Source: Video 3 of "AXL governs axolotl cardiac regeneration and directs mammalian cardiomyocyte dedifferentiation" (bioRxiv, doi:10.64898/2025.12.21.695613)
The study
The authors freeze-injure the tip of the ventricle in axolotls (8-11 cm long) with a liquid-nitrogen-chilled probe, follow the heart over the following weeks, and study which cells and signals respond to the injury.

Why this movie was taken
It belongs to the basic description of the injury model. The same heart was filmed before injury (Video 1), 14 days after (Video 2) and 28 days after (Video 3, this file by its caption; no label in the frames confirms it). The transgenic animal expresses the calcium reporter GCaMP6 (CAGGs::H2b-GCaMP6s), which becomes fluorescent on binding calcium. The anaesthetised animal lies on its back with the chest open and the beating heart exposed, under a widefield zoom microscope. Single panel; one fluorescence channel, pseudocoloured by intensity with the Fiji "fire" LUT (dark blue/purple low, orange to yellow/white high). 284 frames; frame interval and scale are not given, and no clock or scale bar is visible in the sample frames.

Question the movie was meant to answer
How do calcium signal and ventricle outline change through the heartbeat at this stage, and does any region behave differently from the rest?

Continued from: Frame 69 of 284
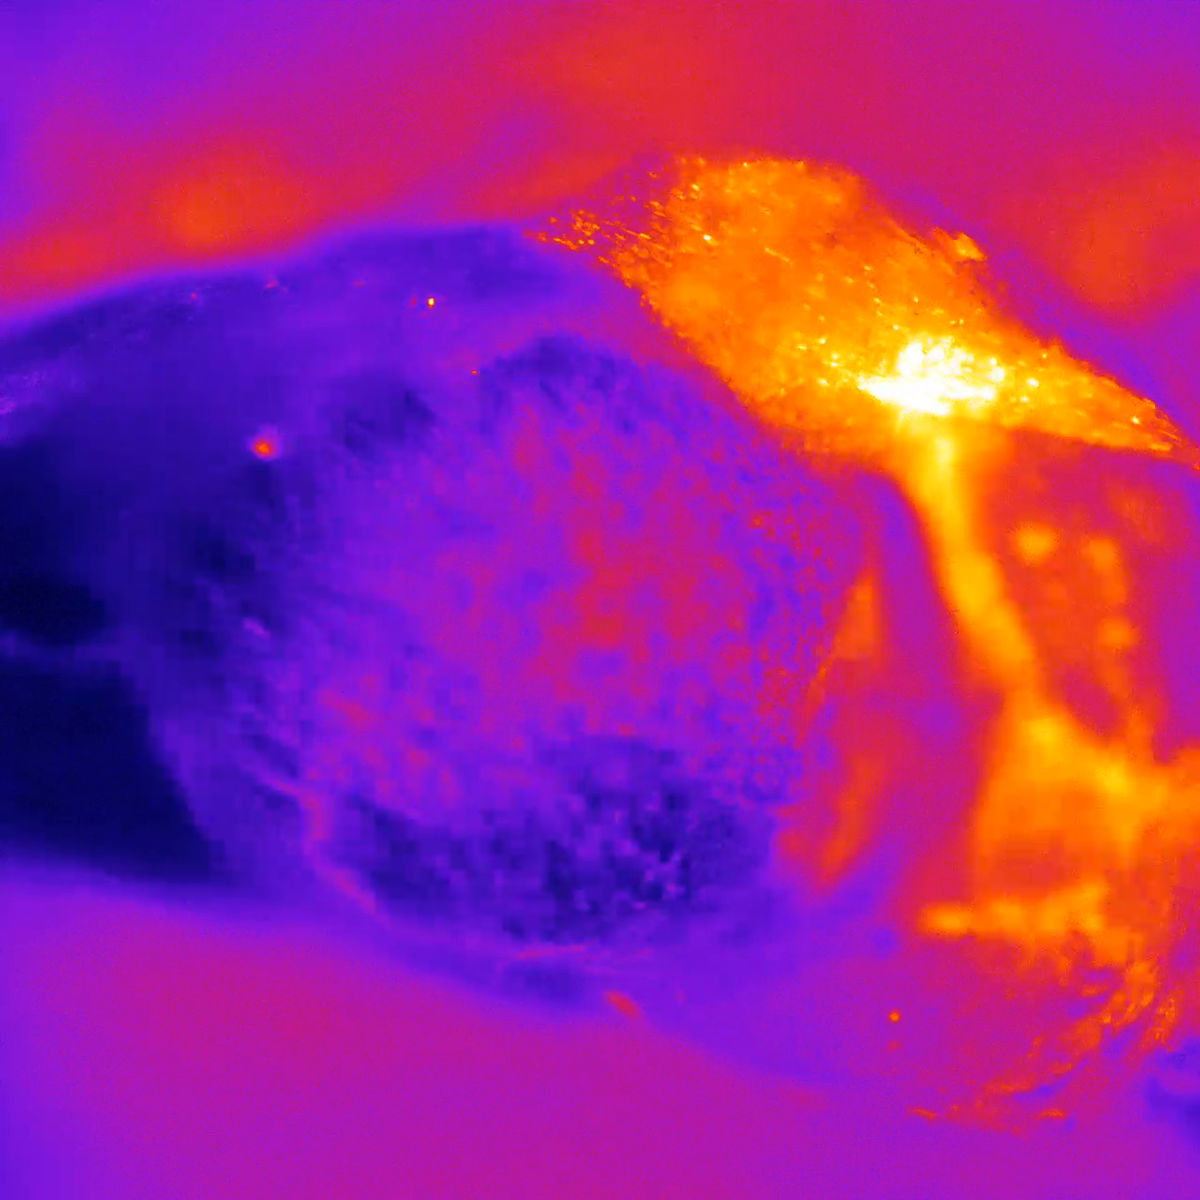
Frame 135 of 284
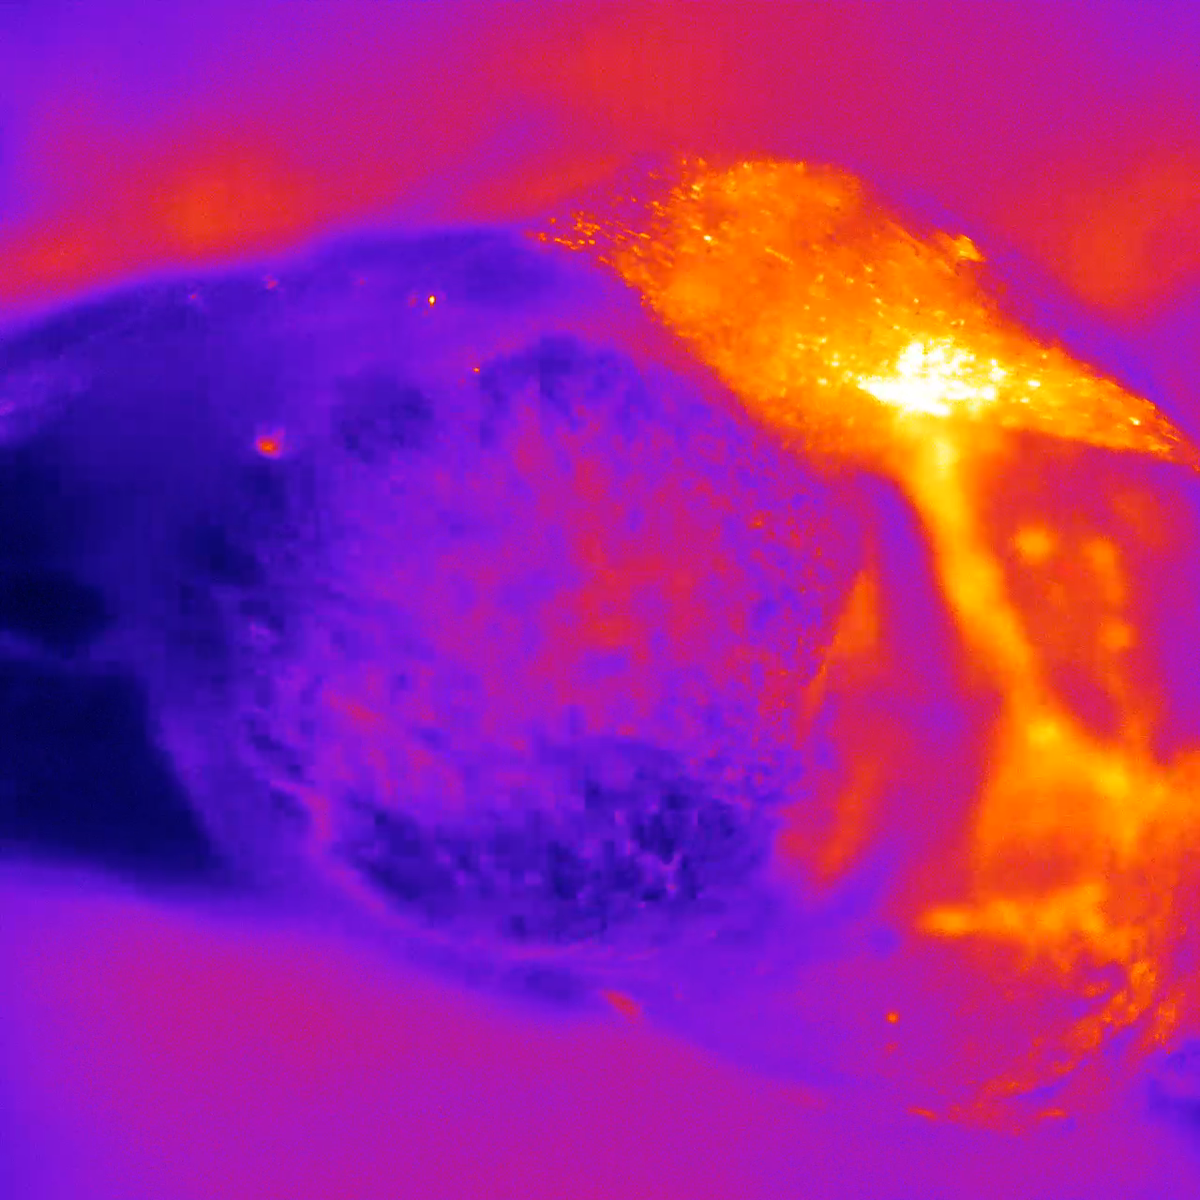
The ventricle keeps the same rhythm and sequence. At frame 135 it is again in early systole, nearly matching frame 69 two beats earlier, so the cycle is about 33 frames. The contracted outline is steady, and the peak signal falls by only about 1% on the display scale. Non-beating tissue nearby dims at least as much, so this slight decline is probably bleaching or lamp drift and not failing calcium handling.

The lower strip again starts late, at frame 107, but has joined by frame 115, except for the small dim patch at its edge. The free-margin patch again holds signal and a pointed contour at frame 127, then rounds out by frame 131. Each beat thus recruits nearly all visible myocardium one-to-one, as expected if cardiomyocytes remain electrically coupled. The dim patch could still be residual injury, but a scar beneath the surface or out of view could be missed.

The neighbouring lobe stays strongly fluorescent through frame 123, while ventricular calcium is falling, then dims by frame 127. This repeated delay strengthens the outflow-tract reading, since that muscle is normally activated after the ventricle.

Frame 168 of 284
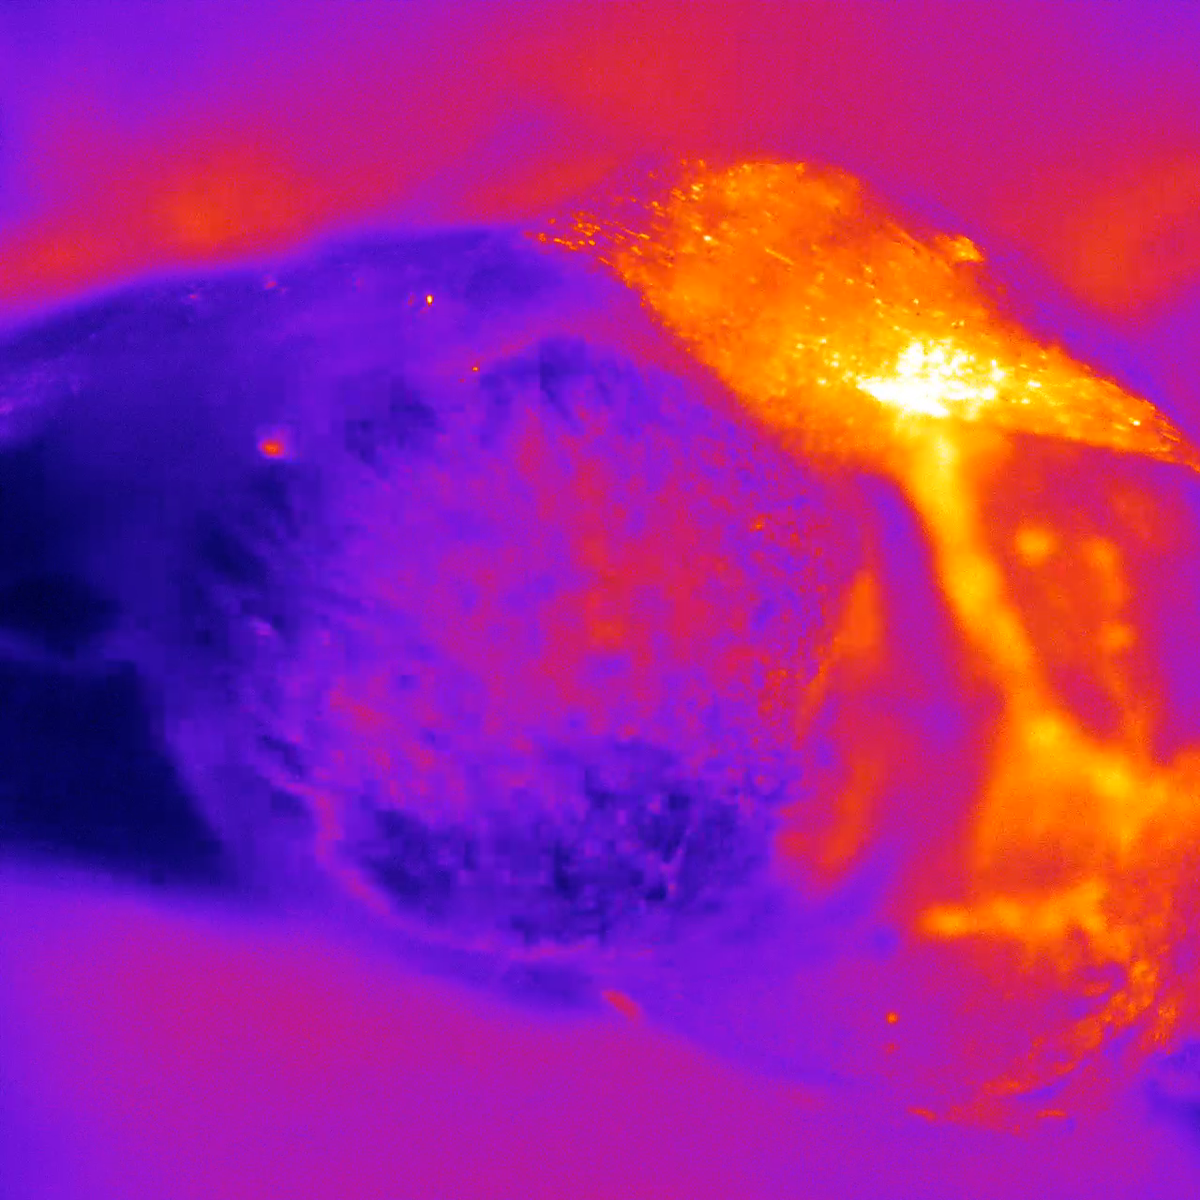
The ventricle completes one more beat with no detectable change in tissue state: frame 168 nearly reproduces early systole at frame 135, again giving a cycle of about 33 frames. Most inward movement is done by frame 141, yet nuclear calcium climbs further to frame 146, again fitting a reporter that trails cytosolic calcium.

The free end, lying away from the presumed outflow tract, is probably the blunt apex and so near the frozen site. Its myocardium brightens and shortens every beat, which argues against a large inert scar on the visible surface. Its rim stays dimmer at the peak, but the smooth fall-off fits wall curvature at least as well as weaker calcium release.

Relaxation starts elsewhere: from frame 148 dark gaps open in the muscle mesh beside the presumed outflow tract and are widest by frame 151, while the free end is still drawn in. The surface there stretches by about 6% per frame as they open, in this beat as in earlier ones, so filling probably begins on this side and blood in the gaps accounts for much of the darkening. Early calcium removal would let that side yield first. The free-margin point at frame 157 and the outflow lobe's late dimming both recur, so these timing differences remain stable.

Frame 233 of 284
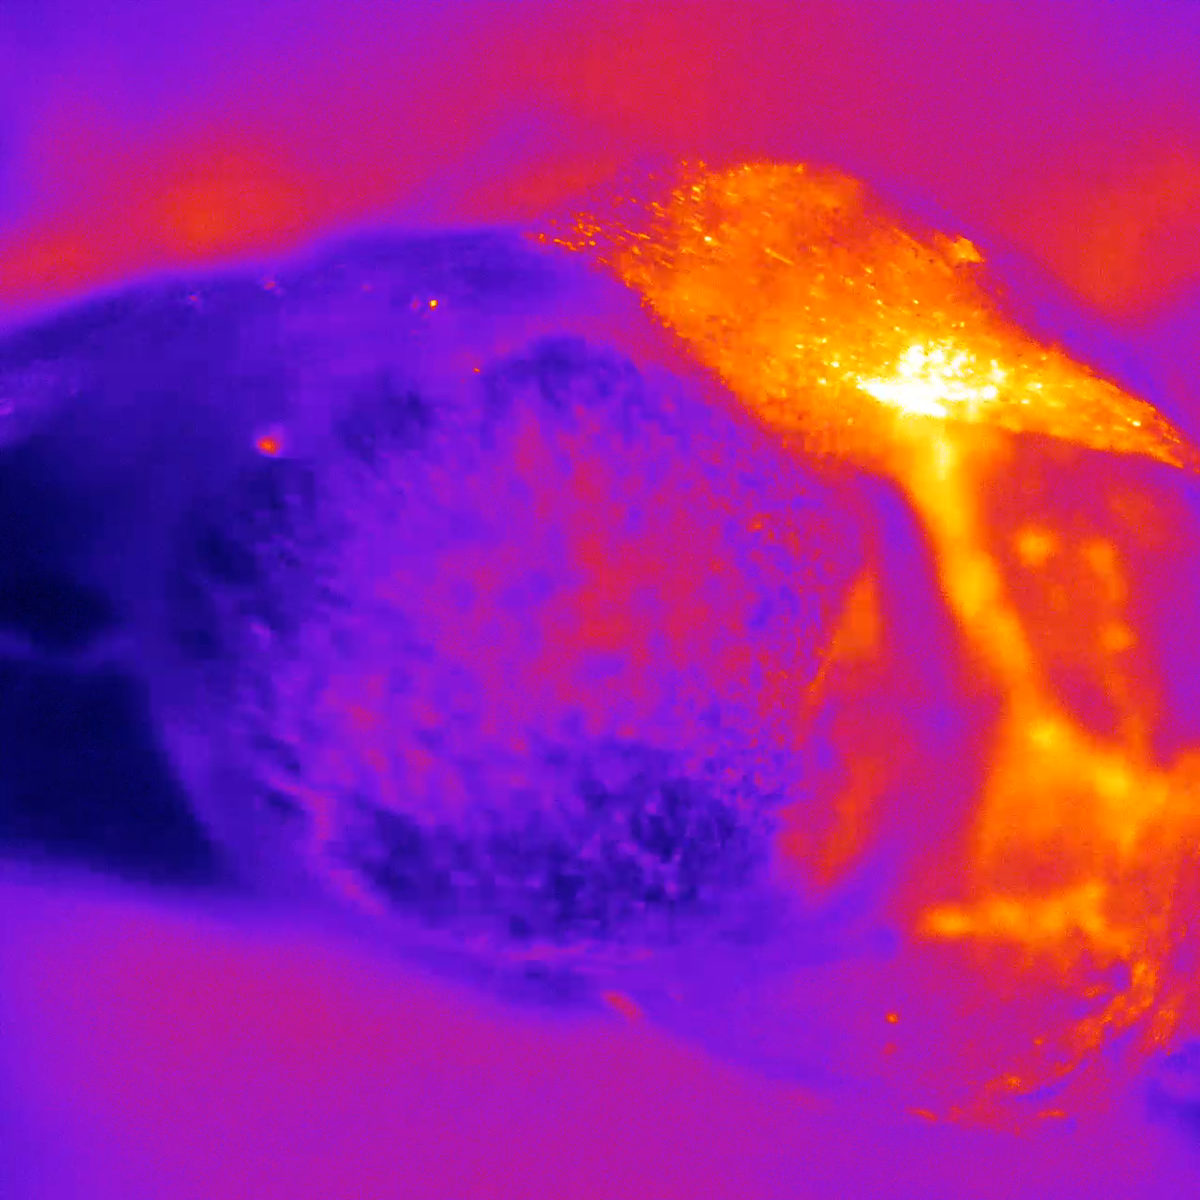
The ventricle completes two more beats without visible change in tissue state: frames 168, 201 and 233 show nearly the same early systole, keeping the cycle at 32-33 frames. Cardiomyocytes again reach a comparable calcium peak, so release and reuptake appear stable through about seven beats.

The small patch at the edge of the late-starting strip still shows less signal than its surroundings at frames 209-213 and 221, and it travels with the wall. That makes fixed tissue more likely than drifting blood, but a scar remnant, a vessel or pigment would all look alike.

At the free end, a smooth, dim layer lies outside the shortening muscle at frames 209-217, and the refilling wall reaches its outer border by frame 221. A similar crescent appears around the free side of the same heart in its pre-injury movie, wide in systole and narrow as the chamber relaxes. Pericardium, fluid or scattered light therefore fits better than repair tissue, and part of the dim rim I attributed to curvature may lie outside the myocardium.

The pointed margin at frame 225 and the outflow lobe's late dimming recur.

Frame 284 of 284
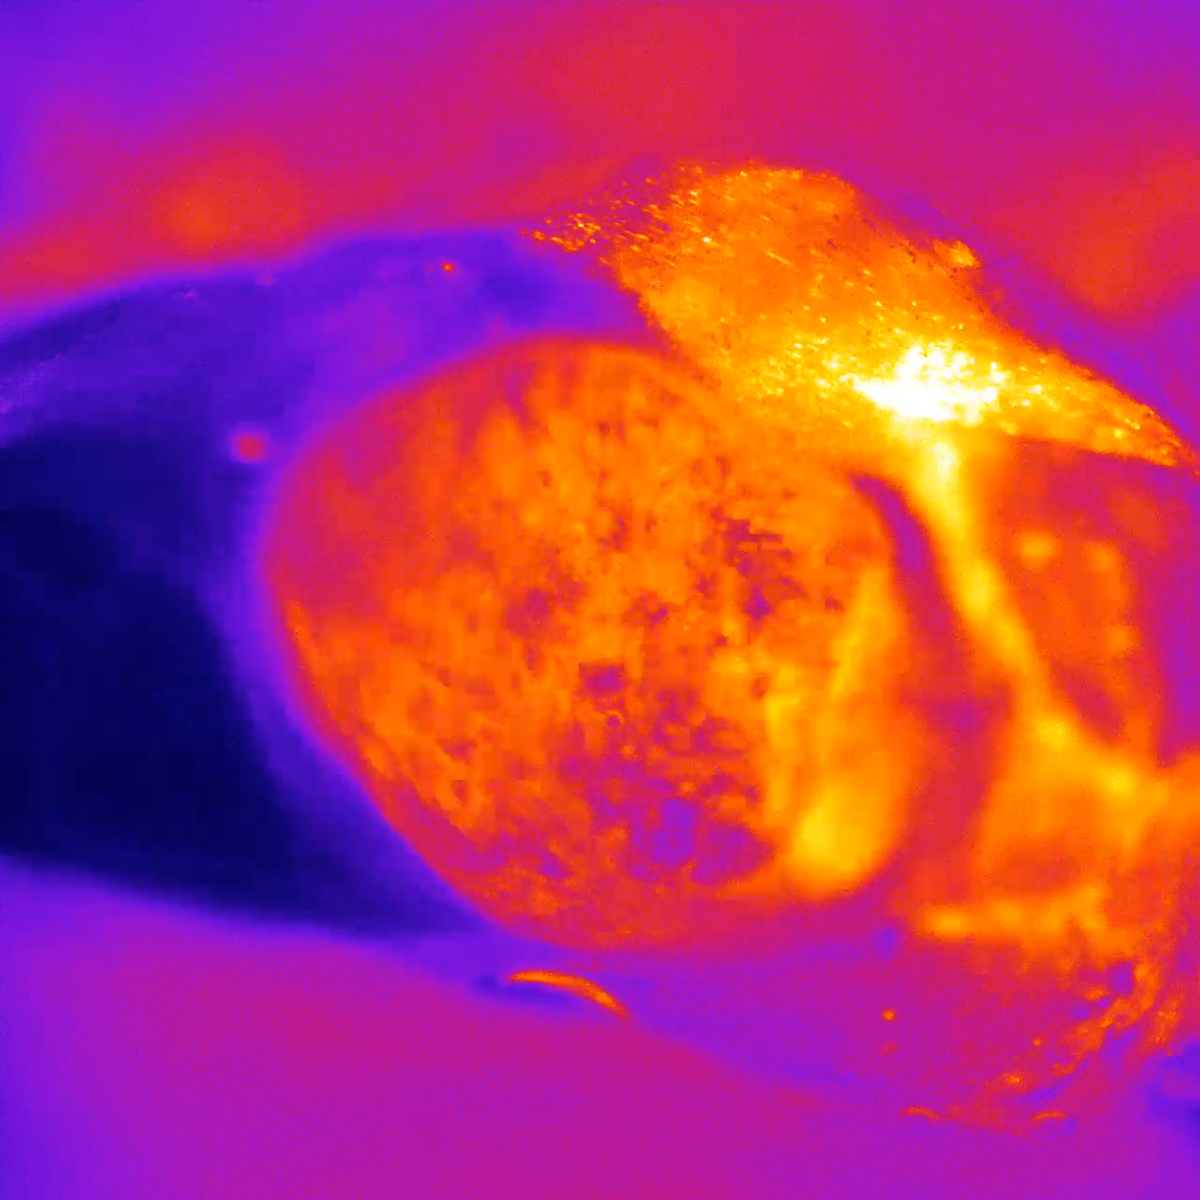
The ventricle ends the movie early in recovery, with its muscle still largely shortened. Frame 284 closely matches frame 252, so the 32- to 33-frame cycle holds and calcium handling shows no clear rundown.

By frame 264 the free wall has already pulled inward while nuclear GCaMP has barely risen. The signal climbs steadily through frame 272 to a peak near frame 276, again fitting a reporter that trails the cytosolic calcium driving contraction.

Muscle beside the presumed outflow tract looks brightest at frame 268, but it does not rise first: over the preceding beats the middle and free side reach half-maximum about a frame earlier, and the lower strip about one and a half frames after it. Its dark gaps at frames 279-280 therefore reflect early relaxation and blood entry more than early activation.

The free-end flank is already dimmer at frame 284, as at frame 252, and bulges at frames 257-259 beside the pointed, brighter patch. In the pre-injury movie of this heart, a margin also brightens late and a pointed corner of the free edge also holds signal during relaxation. Such differences can therefore exist without injury, although I cannot match the positions exactly. Visible myocardium is recruited every beat, and a buried scar remains possible.

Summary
The axolotl ventricle contracts when calcium rises in coupled cardiomyocytes and refills once that calcium is removed. It repeats this for more than eight beats, every 33 frames, with nine evenly spaced calcium peaks and no dropped beat. Without a frame interval, heart rate cannot be given.

In the first beat, the chamber is dim but already contracting at frame 1, and deep in systole at frame 9. Nuclear calcium peaks around frames 13-14 and has fallen by frame 17 while the free end is still drawn in. The signal holds through frames 18-22, then drops as the free end moves out. The chamber is largest near frame 29, and is contracting again before the signal reaches its minimum at frames 31-32. Later beats repeat this: frames 69 and 168 show matching early systole, and frame 284 early recovery. At half-travel, inward movement leads the reporter by about five frames, a seventh of the cycle, probably because H2b-GCaMP6s follows nuclear calcium and is slow. A neighbouring lobe peaks seven to eight frames after the ventricle. It is probably the outflow tract, whose muscle contracts after the ventricle in the axolotl (PMC9705478).

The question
The movie answers this partly. Calcium and outline are clearly coupled but not in phase: the ventricle is broadest near frame 29, starts to shrink while still dim (frames 30-33), becomes bright and compact in systole (frame 13), then refills while still fairly bright (frames 22-25).

Regions differ repeatably. The side beside the outflow tract stretches and darkens first (frames 15-19, 148-151, 279-280). The lower strip starts about one and a half frames late but peaks with the rest (frames 9, 39, 107). The free-end flank dims early and bulges (frames 25-29, 257-259, 284), and an adjoining margin patch keeps signal longer (frames 63, 127, 225). Nearly all visible myocardium still brightens and shortens every beat, so I see no large inert area. The same heart before injury (Video 1) also shows a late-brightening margin, a pointed corner that holds signal and a dim crescent outside the muscle, so none of these by itself indicates scar. The views differ and exact positions cannot be matched; a hidden scar remains possible.

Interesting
1. The free-end wall carries more signal on its way out than on its way in (kymograph, every beat). The pattern is certain. Reporter lag predicts it: contraction begins before the signal rises, and relaxation is well under way before it falls. Wall thickness, blood and the dim outer layer may add to it. Imaging a cytosolic calcium sensor beside a calcium-insensitive fluorophore would separate these.

2. The muscle mesh beside the outflow tract opens dark gaps just after the calcium peak, while its surface stretches by about 6% per frame and the free end stays still. This suggests filling starts on that side, near the valves. The sequence is reliable; blood as the cause is likely but not shown. Blood labelling with simultaneous calcium imaging would test it.

3. The free-end flank dims early and bulges beside a patch that holds signal. This could be compliant healing wall next to slowly relaxing border muscle, but a similar pointed corner before injury makes normal anatomy more likely. Strain and voltage mapping of matched regions before and after injury, then histology for collagen and cardiomyocytes, would decide.

